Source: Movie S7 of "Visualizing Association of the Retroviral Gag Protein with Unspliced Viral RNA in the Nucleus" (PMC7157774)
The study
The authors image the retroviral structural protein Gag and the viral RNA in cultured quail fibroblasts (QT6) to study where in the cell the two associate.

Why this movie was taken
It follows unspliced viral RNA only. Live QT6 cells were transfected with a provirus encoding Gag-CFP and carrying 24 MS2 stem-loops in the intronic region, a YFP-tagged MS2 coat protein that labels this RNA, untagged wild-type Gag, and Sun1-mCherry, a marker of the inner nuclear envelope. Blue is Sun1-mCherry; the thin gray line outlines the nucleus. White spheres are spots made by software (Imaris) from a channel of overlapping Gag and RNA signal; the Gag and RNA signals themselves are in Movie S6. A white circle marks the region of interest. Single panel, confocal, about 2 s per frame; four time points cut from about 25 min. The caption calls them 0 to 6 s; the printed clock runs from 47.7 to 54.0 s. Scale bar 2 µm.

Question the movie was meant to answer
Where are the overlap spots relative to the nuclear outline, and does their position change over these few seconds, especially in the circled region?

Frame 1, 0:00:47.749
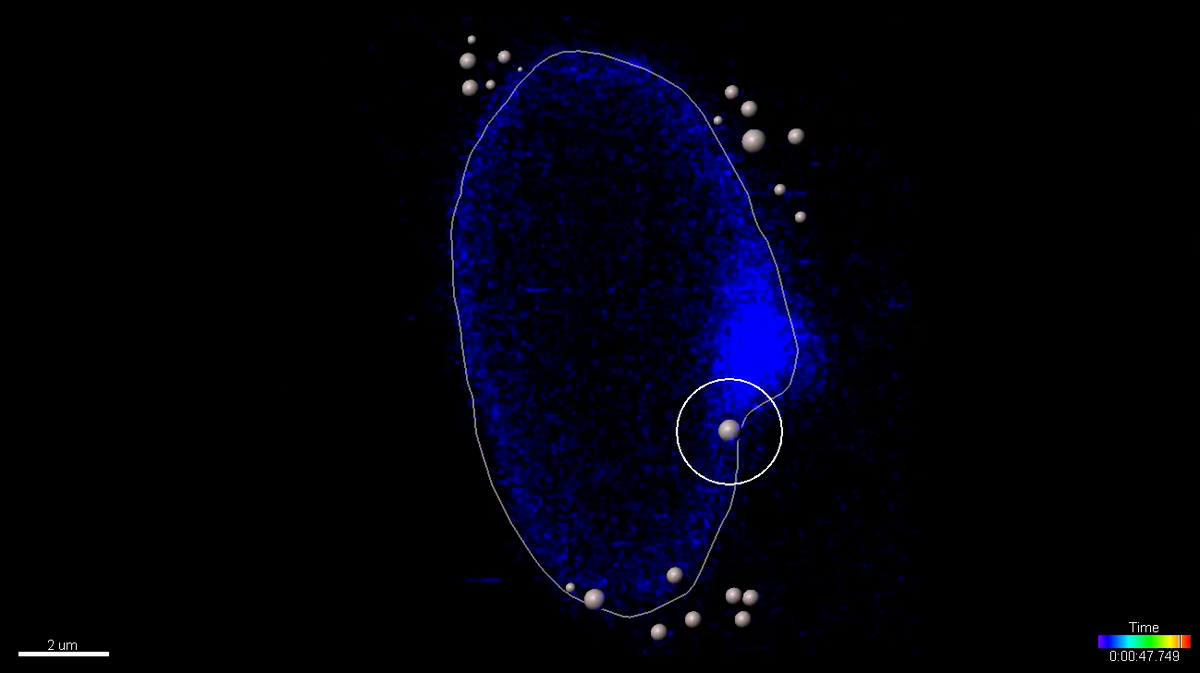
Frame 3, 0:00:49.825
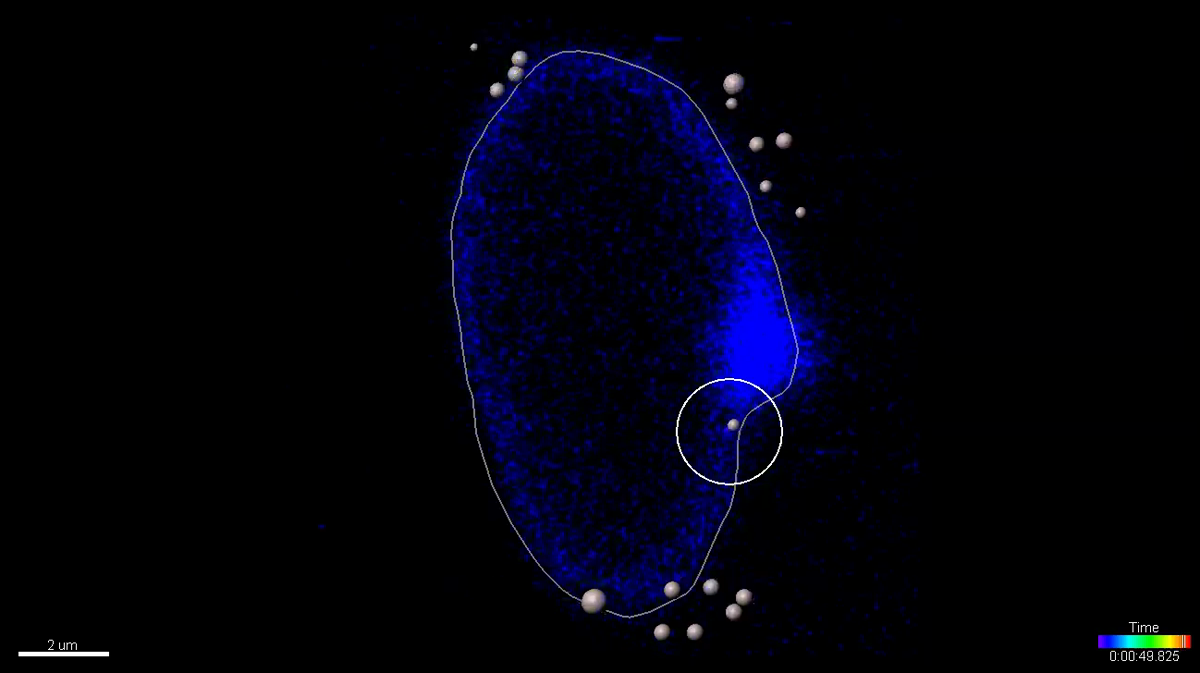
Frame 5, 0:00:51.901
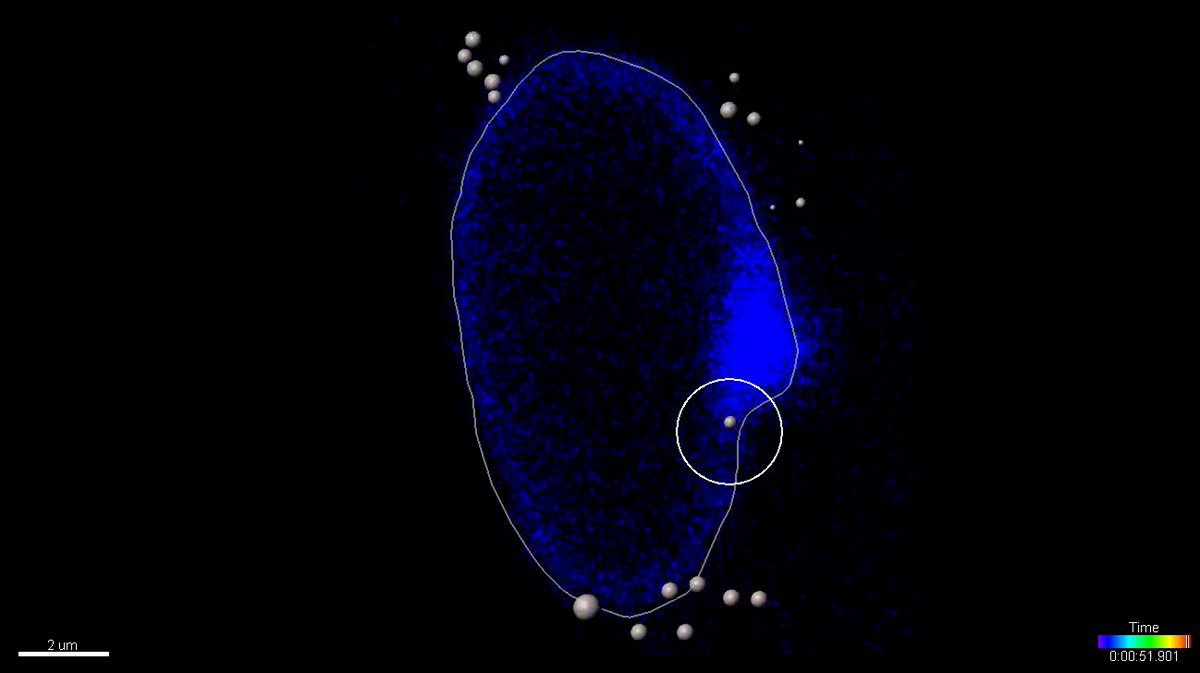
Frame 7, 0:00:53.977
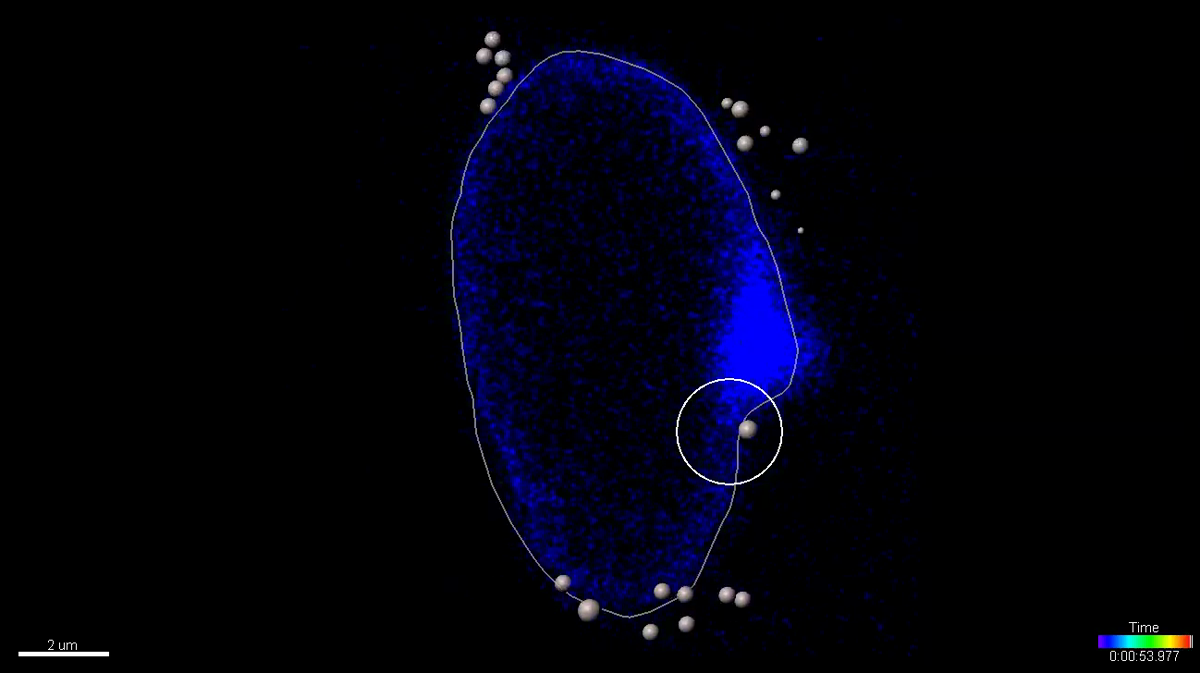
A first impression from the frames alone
The circled Gag-RNA overlap switches from inside to just outside the envelope in one 2 s step. Seen: for three time points the sphere centre stays just inside the outline, then at the fourth it lies about 0.4 µm further out, just beyond the line and still touching it. Its earlier steps were only about 0.1-0.15 µm. From the notes on the companion movie: the main Gag focus barely moves, while a second Gag patch and more RNA appear outside. Inference: a complex straddling the envelope during export, or an overlap maximum passing from a nuclear Gag focus to a separate cytoplasmic complex. If export, Gag-bound genomic RNA would be caught in transit, with dwell at the periphery followed by a fast step. The clip ends before the outcome is seen.

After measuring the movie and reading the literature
Circled virus spot hops across nuclear outline
In one cell, a computer-drawn dot marking overlap of a viral protein and its RNA moves from just inside to just outside the drawn edge of the nucleus; the authors already show this hop and read it as export, but the raw colours do not show one compact spot making the same move.

The circled overlap sphere changes sides once, at one site in one cell. Its centre lies 0.16, 0.12 and 0.22 µm inside the drawn outline, then 0.13 µm outside, with a last step of 0.43 µm. The outline is fixed and the nucleus shifts only about 0.05 µm, so drift is not the cause.

What made it cross is untested. There are four time points, one optical slice and filtered display images, with no later frames, z-stacks, pore label or export block.

The sphere is a software centre placed on thresholded overlap. In the same interval 4 of 17 other spheres move as far, so its step alone says little. The companion movie S6 holds the raw colours of the same recording. Outside the line, both Gag and RNA end higher than they began in 4 of 4 disc choices, and RNA inside falls in all four. With the 7 px disc, none of 132 cytoplasmic patches gained as much in both, though the patches overlap, do not follow the rim, and the authors chose the site. The gain shrinks in larger discs. Inner Gag falls in three disc choices but not in the smallest one, centred on the core. A single-peak Gag fit drifts 0.18 µm and broadens; a two-peak fit keeps an inner peak and adds an outer one, but that fit was bounded and the drawn line hides the gap.

I therefore favour, at about 60%, an overlap maximum passing from a Gag focus at the inner edge to a neighbouring outer signal, which may be an independent complex. Real export or straddling by one complex remains at about 28%. A compact complex making one fast step is not shown.

The other cell shows a crossing in 1 of 1 case: in S2/S4 the Gag focus and its RNA both move across the line. This supports the authors' general reading and shows that whole-focus movement can be detected; it speaks against a general split-at-the-envelope idea. Its earlier clip S3 shows no full crossing.

The event is in the source paper: Fig 3C prints these frames and the text calls it a complex emerging outside the Sun1 signal at 6 s. The nearest other paper, PMC12421996, follows a Gag-RNA complex crossing the rim over minutes with to-and-fro motion. Published mRNA pore transits of about 12 ms to several seconds mean that 2 s sampling cannot establish dwell followed by a fast step. What is left is a caution about reading spot positions in this clip, not a new finding.

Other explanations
(a) One complex exporting or straddling the envelope (authors' reading), about 28%. For: inner loss with outer gain in 3 of 4 disc choices, outward drift of the Gag fit, the other cell's crossing, a 2025 paper. Against: inner Gag core persists in the smallest disc; Gag fit drifts 0.18 µm against 0.43 µm for the sphere; single slice, pinhole 2 AU.
(b) An independent cytoplasmic complex arriving or coming into focus: a form of the best explanation. For: a large Gag patch and abundant RNA lie 1-2 µm outside. Against: outer rise exceeds 132 of 132 sampled patches. Cannot be separated with four frames.
(c) Threshold or pixel noise alone, about 9%. For: 4 of 17 other spheres step as far; the effect weakens with larger discs. Against: the null patches in a check.
(d) Drift or a misplaced outline, about 3%. Measured drift 0.05 µm. The Sun1 edge is soft, so positions within about 0.2 µm of the line are not securely inside or outside.

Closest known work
PMC7157774 (source, opened): same event and frames, read as export of one complex.
PMC12421996 (2025, passages opened; nearest other paper): a Gag-unspliced RNA complex in a stable QT6 line crosses the nuclear rim at 372 s, moves to and fro along the edge and stays within 0.25 µm Gag-RNA distance in the cytoplasm. Same: envelope crossing. Differs: longer tracking with separate foci.
PMC7696413 (passages opened): HIV-1 Gag with unspliced RNA in nuclei; cites the 2020 crossing.
PMC4829213 (passages opened): bulk gRNA export over hours.
PMC4159864 (passages opened): pore transit about 12 ms to several seconds.
Left as new: no biological event; only the caution that in this 1 clip the sphere exaggerates the Gag movement.

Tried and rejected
Drift and moving outline (rejected). Local Sun1 edge shift at the fold (no consistent outward move). Sphere jitter as sole cause (a check could not exclude it; raw channels in a check argue against). Gag focus translating as far as the sphere (not seen; positive control in S2, a check, Gag peak 479,454->465,463 and RNA peak 474,456->463,462 px between frames 3 and 5). Disc size and position (outer end-rise and inner RNA fall hold in 4 of 4, inner Gag fall in 3 of 4). Not run: formal one- versus two-peak comparison, rim-restricted null patches, S1.

